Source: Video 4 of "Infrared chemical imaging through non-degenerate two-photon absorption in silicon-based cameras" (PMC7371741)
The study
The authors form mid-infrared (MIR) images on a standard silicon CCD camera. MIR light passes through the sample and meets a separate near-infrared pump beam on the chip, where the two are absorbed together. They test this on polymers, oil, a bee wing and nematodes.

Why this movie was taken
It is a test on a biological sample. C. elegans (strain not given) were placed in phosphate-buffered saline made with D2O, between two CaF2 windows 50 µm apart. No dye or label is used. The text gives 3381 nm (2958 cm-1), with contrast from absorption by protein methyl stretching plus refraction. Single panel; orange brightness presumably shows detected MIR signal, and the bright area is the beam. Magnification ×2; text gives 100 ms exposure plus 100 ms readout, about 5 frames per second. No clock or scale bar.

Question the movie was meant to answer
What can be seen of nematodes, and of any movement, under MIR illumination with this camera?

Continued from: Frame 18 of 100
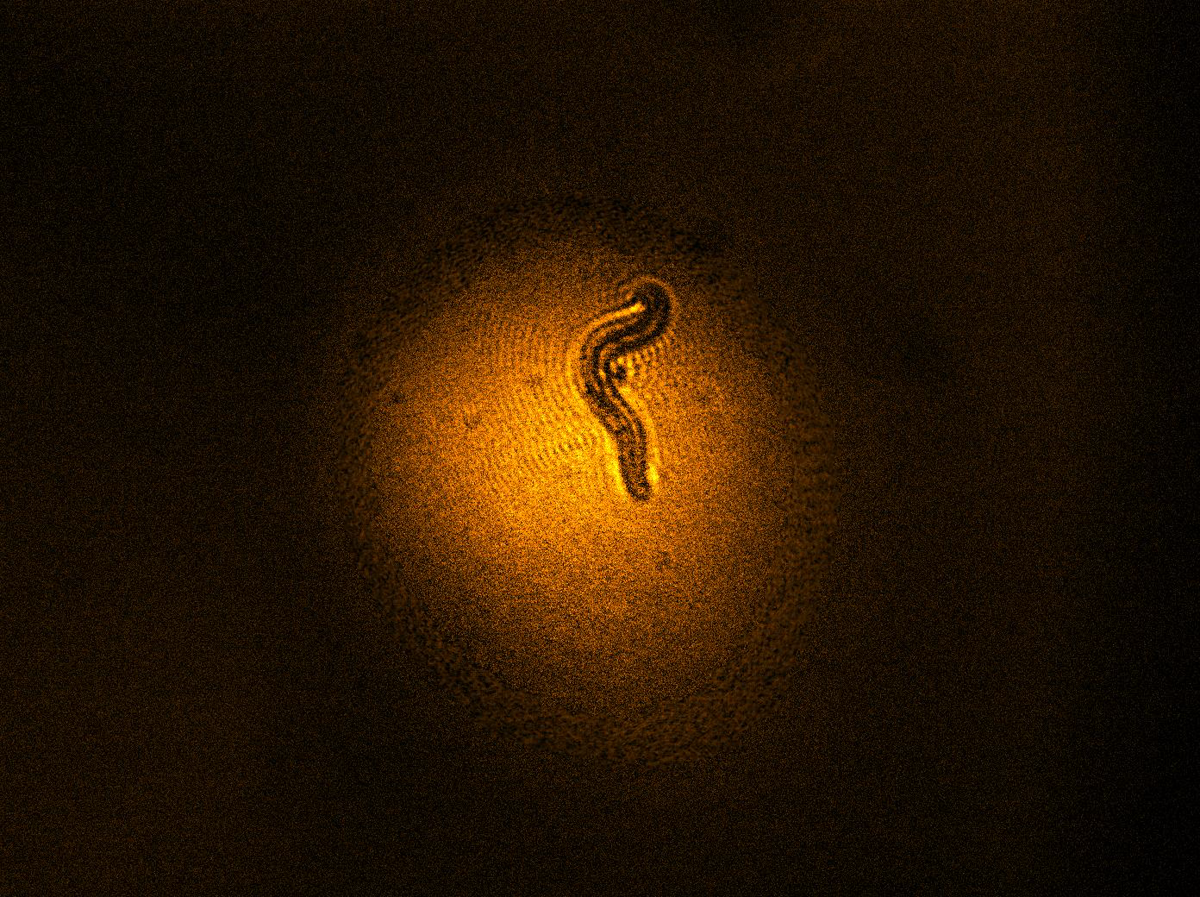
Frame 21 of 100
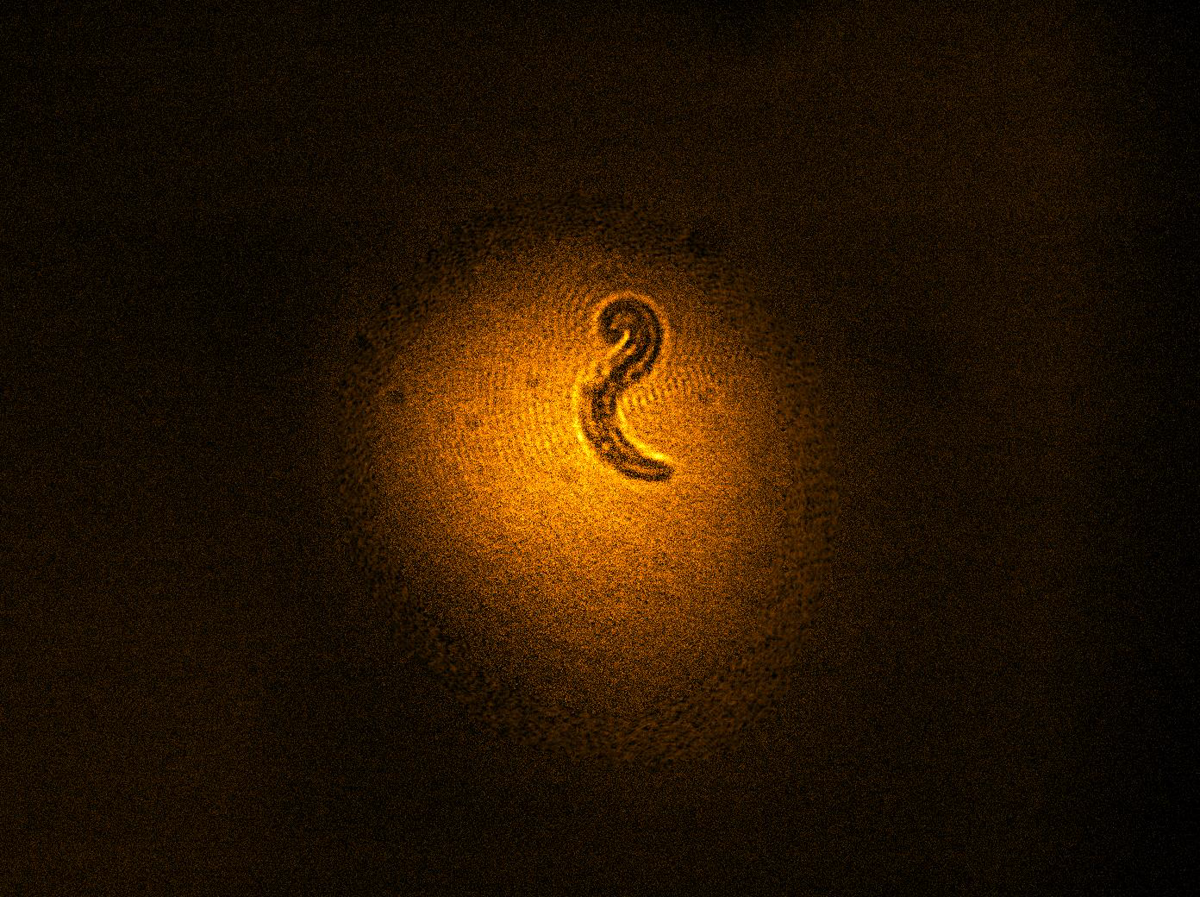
The worm carries its large bend further toward the tip over about 0.6 s, strengthening the case for a travelling wave. The bend shifts by about two body widths along the body, and in the last 0.4 s it takes in the front part, swinging the tip toward the bend's concave side. Muscle on that side has probably been recruited progressively closer to the tip, while opposing muscle is inhibited.

At the other end, the counter-bend tightens into a hook. If the hooked end is the head, its deep flexion may be starting the waves that pass tailward to the tip, as in forward movement; a reversal would require the opposite identity.

The tip also draws back, but the hook does not move away from it, so the two ends converge without clear thrust.

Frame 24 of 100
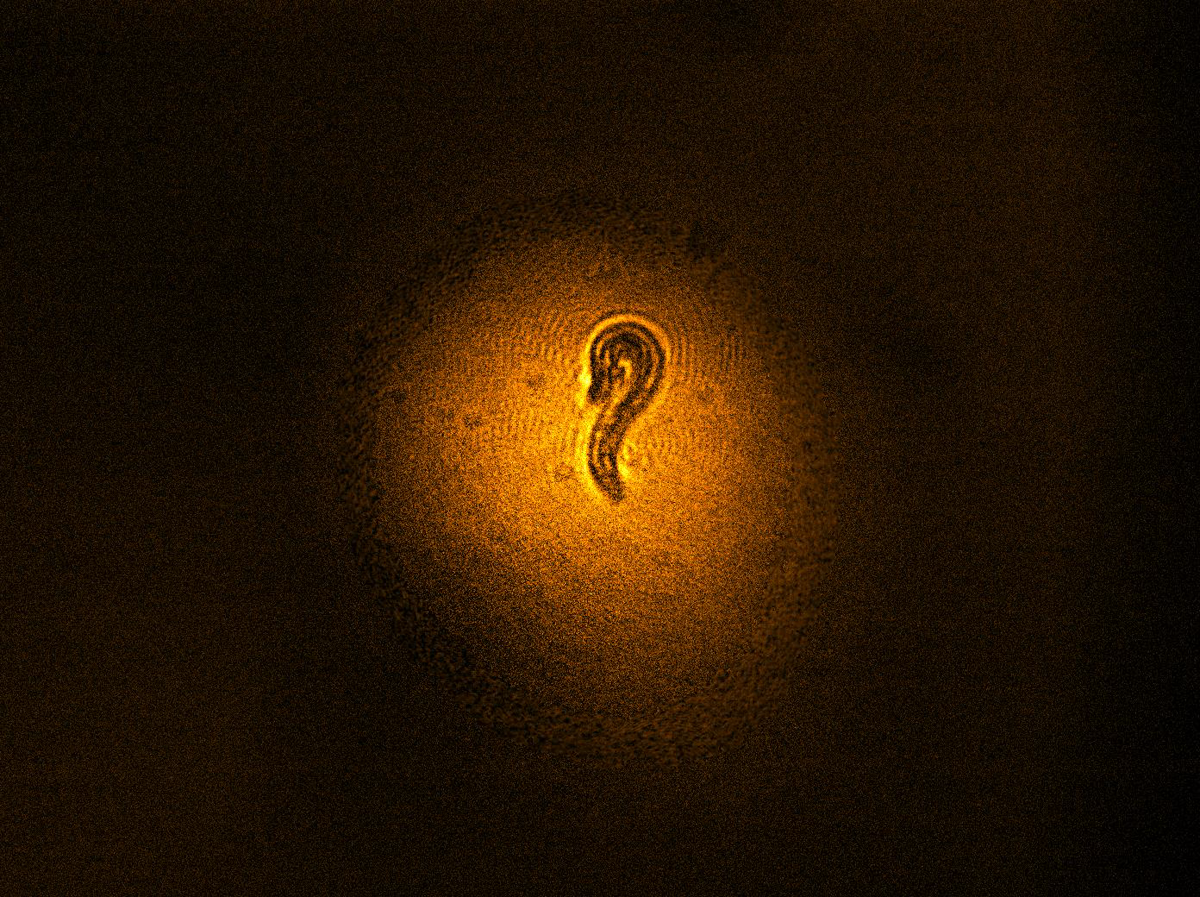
The worm's hooked end folds into a nearly closed loop and then sweeps down alongside its own body, resembling the start of an omega turn. In *C. elegans*, an omega turn brings the head back past the body to reorient it, usually through deep ventral contraction. Over the first 0.4 s the end meets or overlaps the mid-body; by 0.6 s its last stretch is straighter and points back toward the tip. Muscle next to that end has probably relaxed while contraction continues further along the same side.

At the other end, the old bend runs off the body: its curved stretch shortens and the tip swings outward, fastest in the last 0.2 s. Curvature fading first near the hooked end and last at the tip supports waves running from hook to tip. That favours the hooked end as head in forward movement and the tip as tail, though an unusually deep tail curl in reversal remains possible. Nearby particles stay put, so flow is unlikely.

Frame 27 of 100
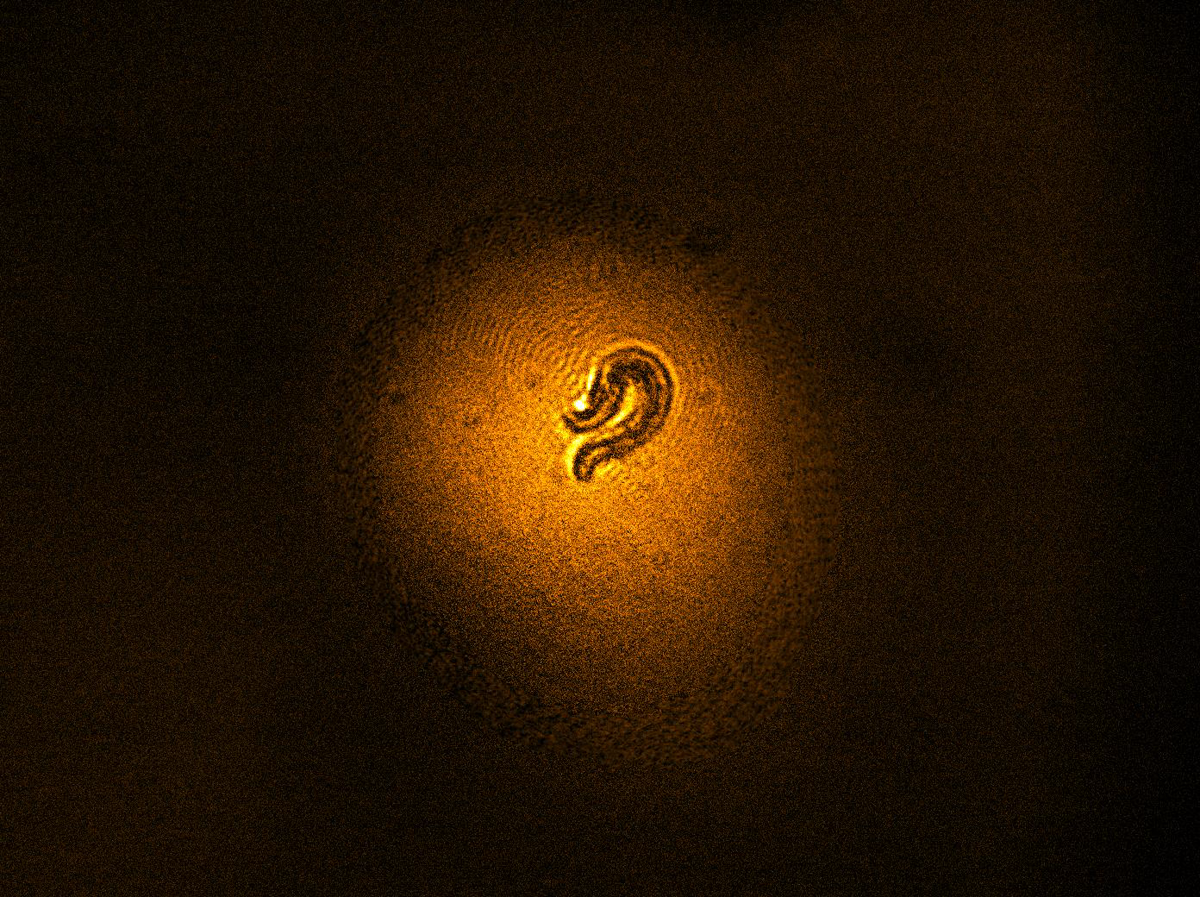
The worm opens its deep fold by bending the hooked end the other way, so the omega-like posture passes back into undulation. Over 0.6 s that end slides down past the mid-body, and from about 0.4 s its last stretch flexes outward, away from the body. Muscle on the formerly stretched side has probably taken over there while contraction persists further along, at the apex of the large bend.

That large bend also reaches closer to the tip. The older counter-curve, spread over the rear third at first, nearly straightens and ends as a short, sharp curl in the last body width. A new bend at one end, with the old one squeezed toward the other, strengthens the hook-to-tip wave and a head at the hooked end, though a reversing tail is not excluded. The late curl could instead be a separate tail flexion.

The tip draws back and the hooked end advances, as forward movement predicts, but the apex also shifts sideways by about a body width, so the body slips rather than tracking its own path. Surrounding particles stay put.

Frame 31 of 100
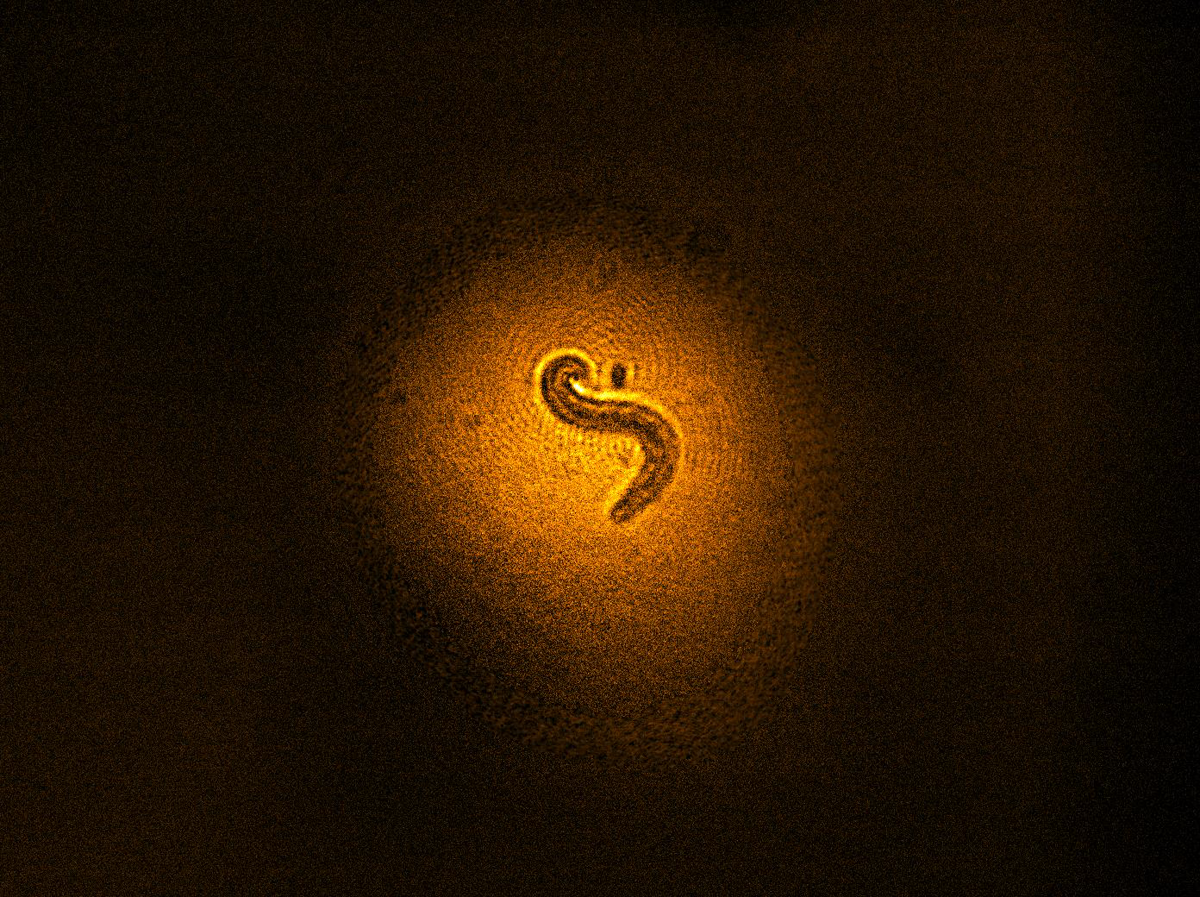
The worm starts the next half-cycle of its undulation, curling the probable head tightly to the side opposite its earlier fold. Over the first 0.4 s that end rolls outward into a hook, which then closes almost into a coil. Muscle on this new inner side is probably contracting strongly while the opposite strip is inhibited.

The older large bend opens from a U to a broader curve and shifts well toward the tip. The short curl there fades, and the tip swings outward, mostly in the last 0.4 s. New curvature at one end and loss at the other again support a hook-to-tip wave, but a reversing tail is still possible. The two ends mainly spread apart as the fold opens, so net thrust is unclear.

Deep flexion to both sides weakens the omega-turn reading, since those turns are usually made through the ventral side [PMC5030097]. The bends on this end have now begun about every 2 s on alternating sides, and mid-body returns to the same curvature about 4 s after it last held it, which supports a cycle near 4 s.

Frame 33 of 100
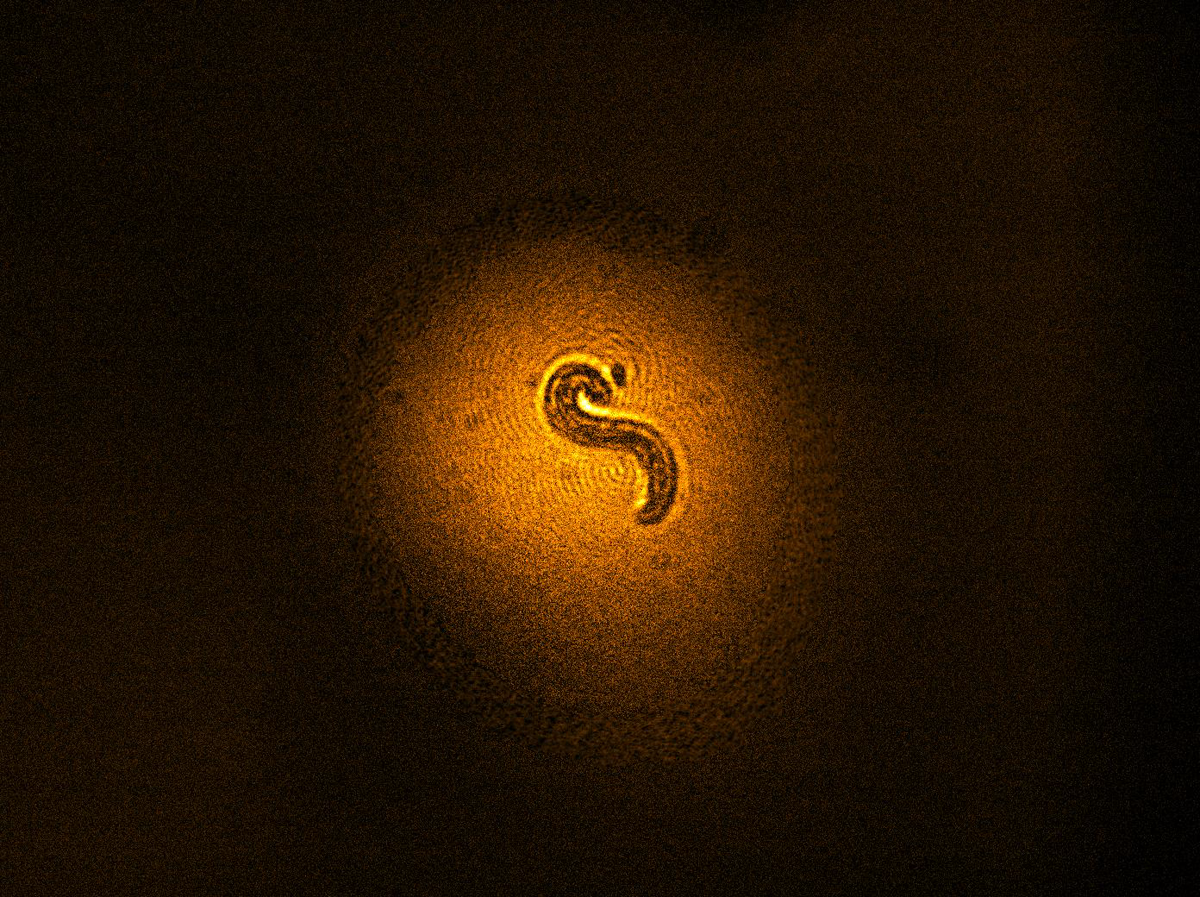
The worm feeds the bend begun at its probable head further into the body, so the coil grows into a broader loop over about 0.4 s. The curled end rolls round past the inside of the loop until it lies close to the fixed spot, and more of the body behind it joins the curve. Contraction on the inner side has probably spread to the next muscle cells tailward, rather than simply tightening at the end.

At the other end, the older, opposite bend is squeezed into the last third of the body, as the tip swings outward and keeps a short curl. A similar curl on the other side ended the previous half-cycle, which makes a separate tail flexion less likely and supports bends running off the tail.

The loop's outer edge hardly moves, so the worm reshapes with little net thrust, perhaps slipping in the buffer. A reversing tail-first wave remains possible.

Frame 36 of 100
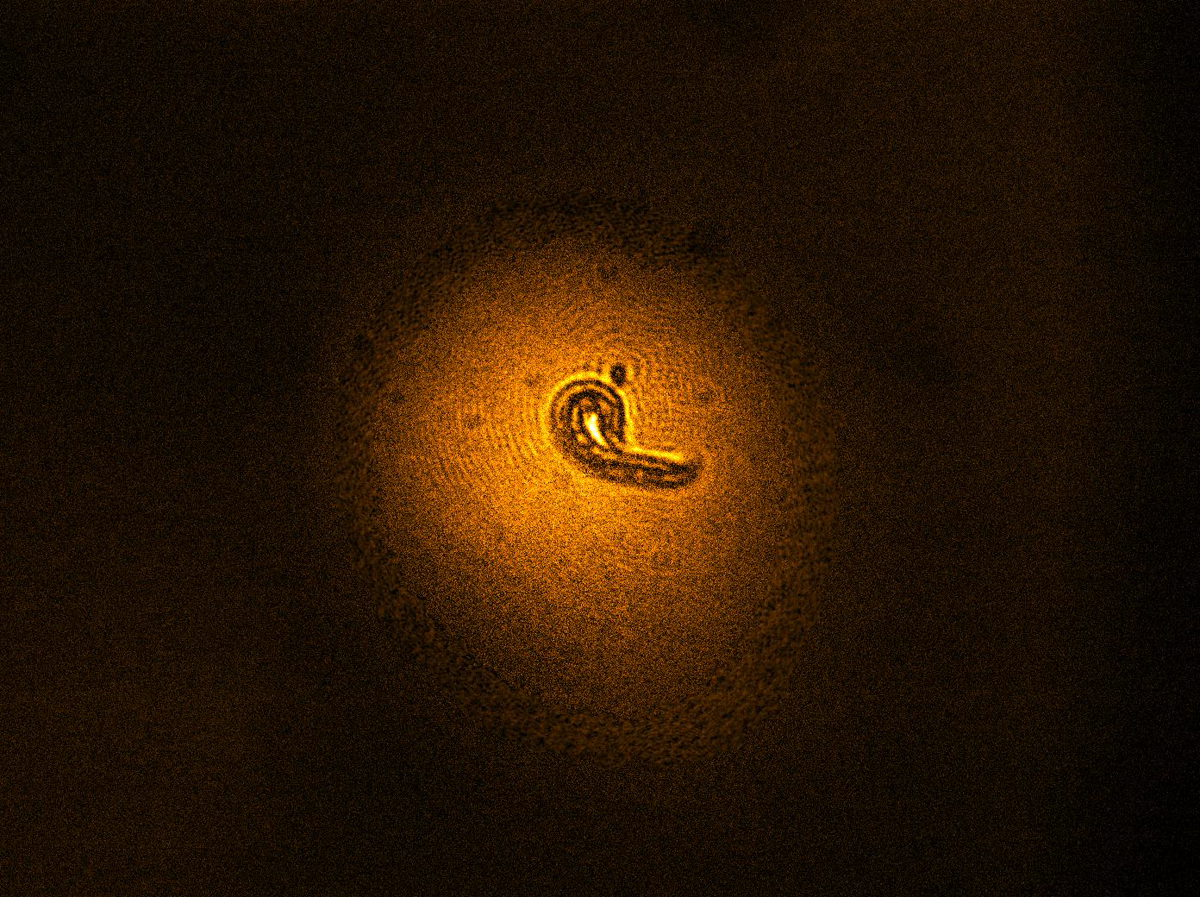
The worm passes its bend almost to the far end of its body, so the S becomes a J-like shape curved mainly to one side. The older counter-bend opens steadily over 0.6 s and is nearly gone, while the probable tail sweeps outward and finishes turned slightly the new way. Muscle there has probably relaxed on the former inner side as contraction arrives on the other, although viscous drag and cuticle recoil may add to the swing.

At the probable head, the tight coil opens into a deep U as the end straightens and slides down until it abuts the mid-body. Contraction is probably easing near the head but persisting further along, which strengthens the hook-to-tip wave.

This roughly mirrors the fold about 2.4 s earlier, as expected half a cycle on. The loop shifts only about half a body width from the fixed spot. Over the last 4 s or so the body has crept slowly in the direction it entered, although waves running this way should push it toward the hooked end. The bends are therefore probably slipping, and the creep may be a passive drift. Head identity remains unproven.

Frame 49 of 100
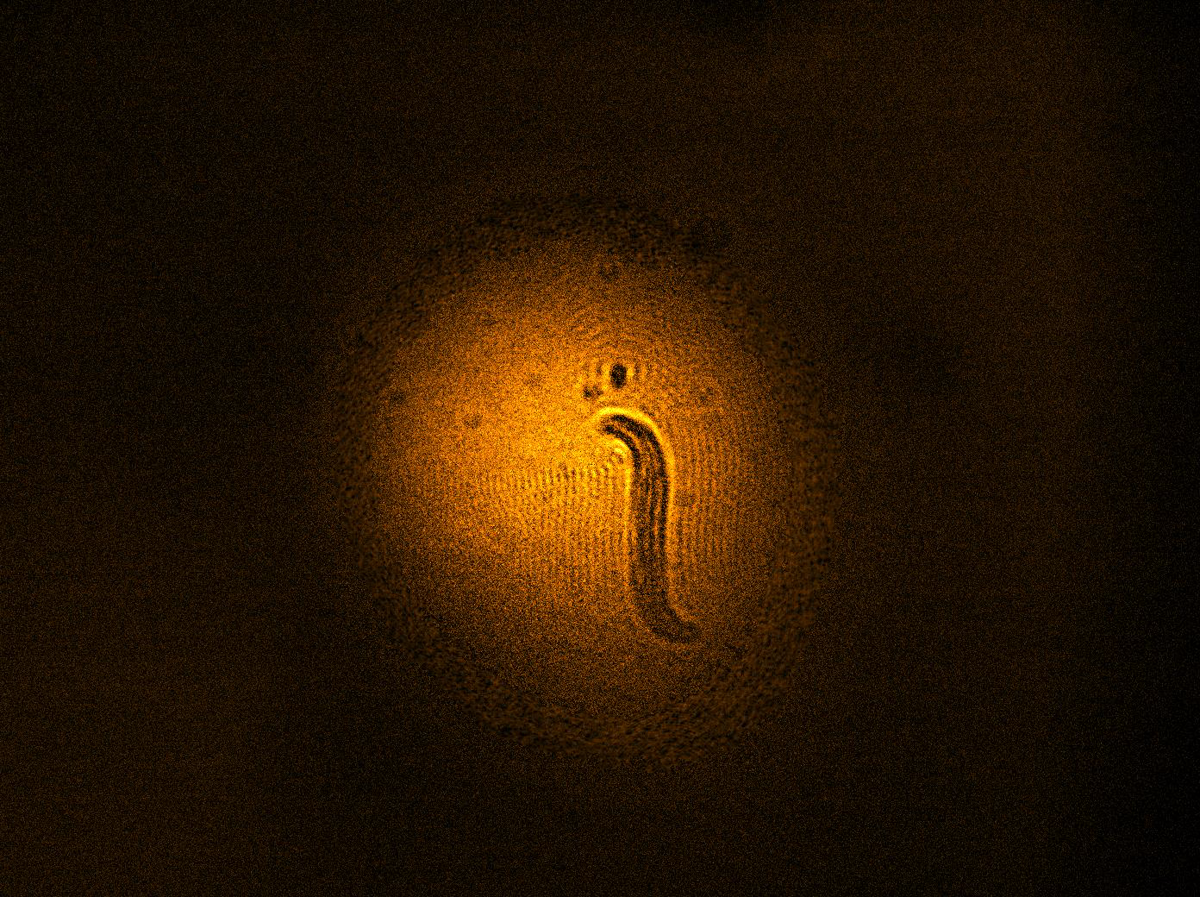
The worm uncoils and travels clear of the fixed spot, now sending its bends away from the other end. First the probable tail curls to the loop's inner side, completing the previous bend, then swings outward about 0.4 s later. The loop opens into an S within another 0.6 s. Over the last 1.2 s, the main bend runs from the lower half almost to the end nearest the spot, while the far end advances and starts an opposite bend. The body's centre shifts by about three body widths, mostly after the loop opens, so waves and travel now agree: alternating muscle contraction is probably producing net movement, although straightening adds to the reach.

The former tip leads, and the wave direction has reversed. During the fold, the hooked end only abuts the mid-body and then lifts away on the same side, never crossing it, so the two ends have probably not been confused. In *C. elegans*, B-type motor neurons drive the head-to-tail bends of forward movement and A-type the tail-to-head bends of reversal, so a switch between them is likely [PMC5780044]. This weakens the hooked-end-as-head reading: the worm may now be backing up, or moving forward after an earlier reversal and deep bending.

